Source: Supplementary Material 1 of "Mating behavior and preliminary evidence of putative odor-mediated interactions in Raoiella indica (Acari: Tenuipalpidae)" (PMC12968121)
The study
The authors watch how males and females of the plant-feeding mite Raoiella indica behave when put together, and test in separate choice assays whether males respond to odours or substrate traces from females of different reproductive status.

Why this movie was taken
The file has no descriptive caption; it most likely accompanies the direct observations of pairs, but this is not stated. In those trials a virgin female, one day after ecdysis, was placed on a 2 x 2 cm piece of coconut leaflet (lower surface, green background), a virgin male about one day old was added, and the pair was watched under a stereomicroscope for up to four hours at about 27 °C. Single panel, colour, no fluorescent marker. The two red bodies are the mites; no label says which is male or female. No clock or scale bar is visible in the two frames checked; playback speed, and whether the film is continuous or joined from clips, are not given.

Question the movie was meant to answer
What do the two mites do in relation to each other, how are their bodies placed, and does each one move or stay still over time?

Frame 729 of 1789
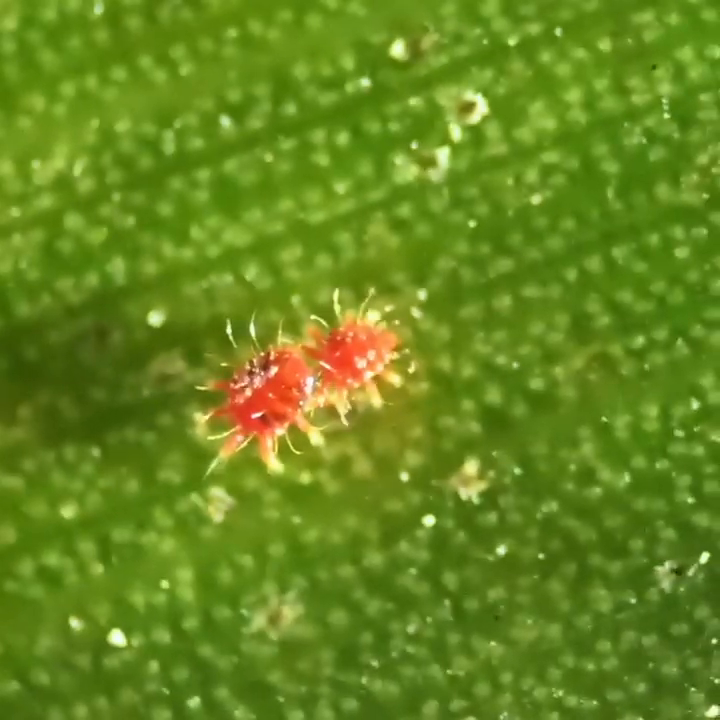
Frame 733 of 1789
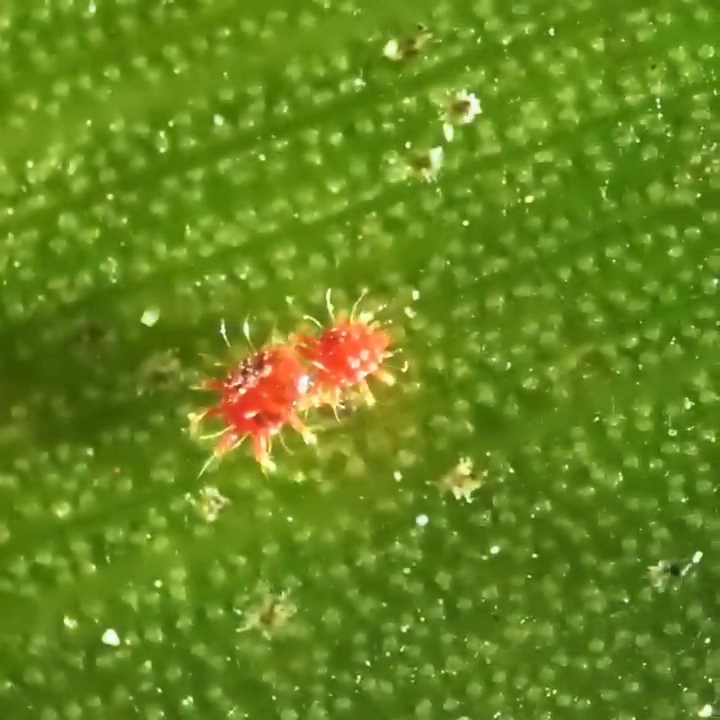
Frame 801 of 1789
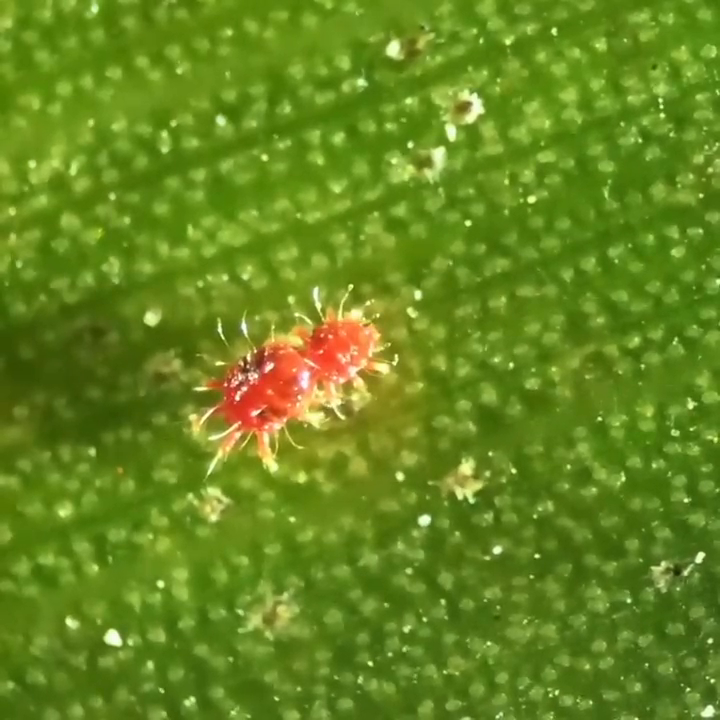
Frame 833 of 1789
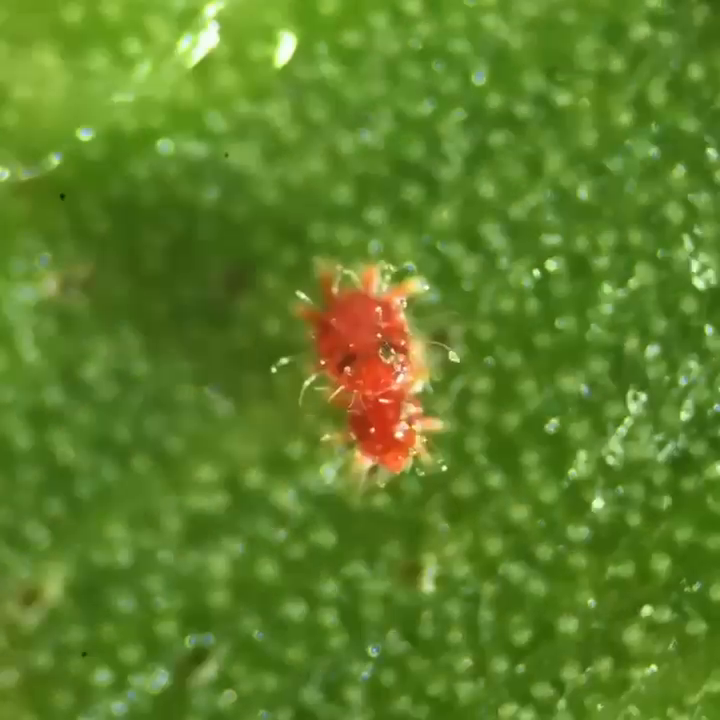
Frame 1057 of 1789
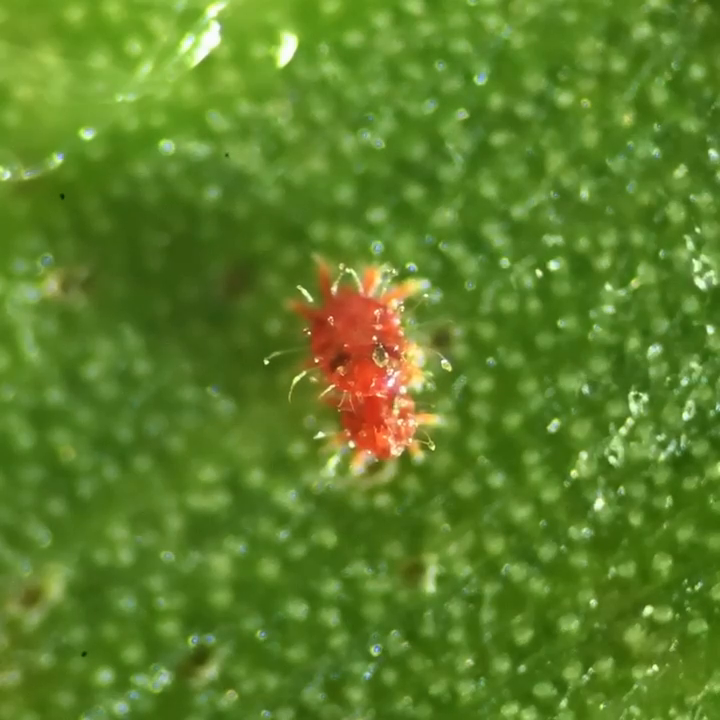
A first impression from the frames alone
Probable male folds his rear upward over his own back only after his front end is lodged at her rear. Seen: at 833-869 a smooth narrow tip trails behind. By about 971-1057 it has lifted and folded forward, the exposed body is shorter, and the setae stand up or point toward the partner, while the visible legs stay about in place. Known: in related spider mites the male slides in from behind and bends his rear up to bring the aedeagus to the female opening. Inference: placing the front end and flexing the rear may be two separate steps, with contact under her rear releasing the second. The background does not describe the posture, and this is the best direct view of it starting.

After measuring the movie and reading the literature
Male mite curls his rear up to mate
In the one fold filmed, a male red palm mite whose front end is already under the female's rear curls his tail end up and forward over his own back, the mating posture that the source paper already describes and pictures.

Three things cannot be tested with this film: how high the male's rear rises, when the fold begins, and what triggers it. There is one fold, from above, and its clip starts after a cut. Within those limits the fold is real, and it is also the third of four mating stages in the source paper.

At frame 832 the smaller mite's front is already covered by the larger mite and a smooth pale tip trails behind. The tip becomes a lobe fringed with setae that rides forward over his own back. I mapped movement between 928 and 1048, after the main refocusing. Leaf points moved -1 to +2 pixels along the body axis. The 27 usable points on the female moved 0-5. The 20 on the front of the male's exposed body also moved 0-5, but 18 of 21 on his rear moved 8-19, all towards the female; sideways shifts were at most 4. The seta row gave 16-19 pixels whether tracked forward or backward. Drift, walking or refocusing would not move only his rear. A small roll remains possible.

Several measurements limit the reader's account. The outline hardly shortens relative to a spot on his back, from 43 to 37-40 pixels. The tip was already retreating when the clip opened. Before the refocusing the gap between his back spot and her rear seta closed by about 6 pixels, and from 913 it changed by 0-5 depending on the track. So early folding overlapped with advance or covering. His leg shifted by about 10 pixels later, and the fold partly slid back after about 1081 and looks looser by 1192-1273. 'Front covered first, then most of the fold' holds in one of one event. 'Two separate steps' is not established, and 'contact releases the fold' is untested.

The paper says that after standing behind the female the male bends his opisthosoma and raises the aedeagus towards her genital opening, a stage of about one minute completed by all 23 pairs. Its ethogram shows this with labelled photographs in which the smaller mite behind is the male. Two-spotted spider mite males do the same: they slip beneath from behind and bend the abdomen tip upwards.

What is left as new is a frame-by-frame course of one bend. It illustrates known behaviour. A side view of many pairs from approach onward would be needed to ask about a trigger.

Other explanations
Focus change alone (0.03): real at 880-907 and 967-976, but the front half of his body, the female and the leaf do not shift with the tip, and the ramp runs on at 985-1048. 
Forward walking or being covered as the whole story (0.04): contributes about 6 px at 832-877 and 0-5 px later, but cannot move the rear 8-19 px while the front moves 0-5. 
Body roll as the whole story (0.04): sideways shifts were only -3 to +4 px; a small tilt is not excluded. 
Leaf drift or splice (under 0.01): leaf points -1 to +2 px; no cut inside 832-1273. 
On timing: advance and fold as one overlapping movement rather than two steps (about 0.6), because the gap closed during early folding.

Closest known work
Nearest: PMC12968121, the source (opened): same bend, same order, same species, 23 pairs; left as new is only a pixel-level time course of one bend. It also cites Haramoto 1966, Manglitz and Cory 1953 and Gerson 2008 (not opened) for other tenuipalpid males crawling beneath the female and raising the opisthosoma. PMC10391926 (opened by passage): Tetranychus urticae males slip beneath the female from behind and bend the abdomen tip upwards; same sequence, other family. PMC3742417 (opened by passage): precopulatory tactics, no folding posture in the passages returned. PMC7203586 (opened by word search): no match for the posture words.

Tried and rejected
Whole-body red length is too coarse for the fold. My earlier 30 -> 20 px gap closure and 'flat gap from 913' were withdrawn or narrowed because separate tracks disagree. The later clip (1279-1533) as a noise control showed 0 px in 42 points, but it is nearly motionless and so a weak control; leaf and female points in the same frames are the better one. No speed in seconds, as playback rate is unknown. Earlier and later clips were viewed but not joined into one timeline because of cuts. Nine searches or rereadings of search results showed no paper on a contact trigger among the titles and abstracts returned.

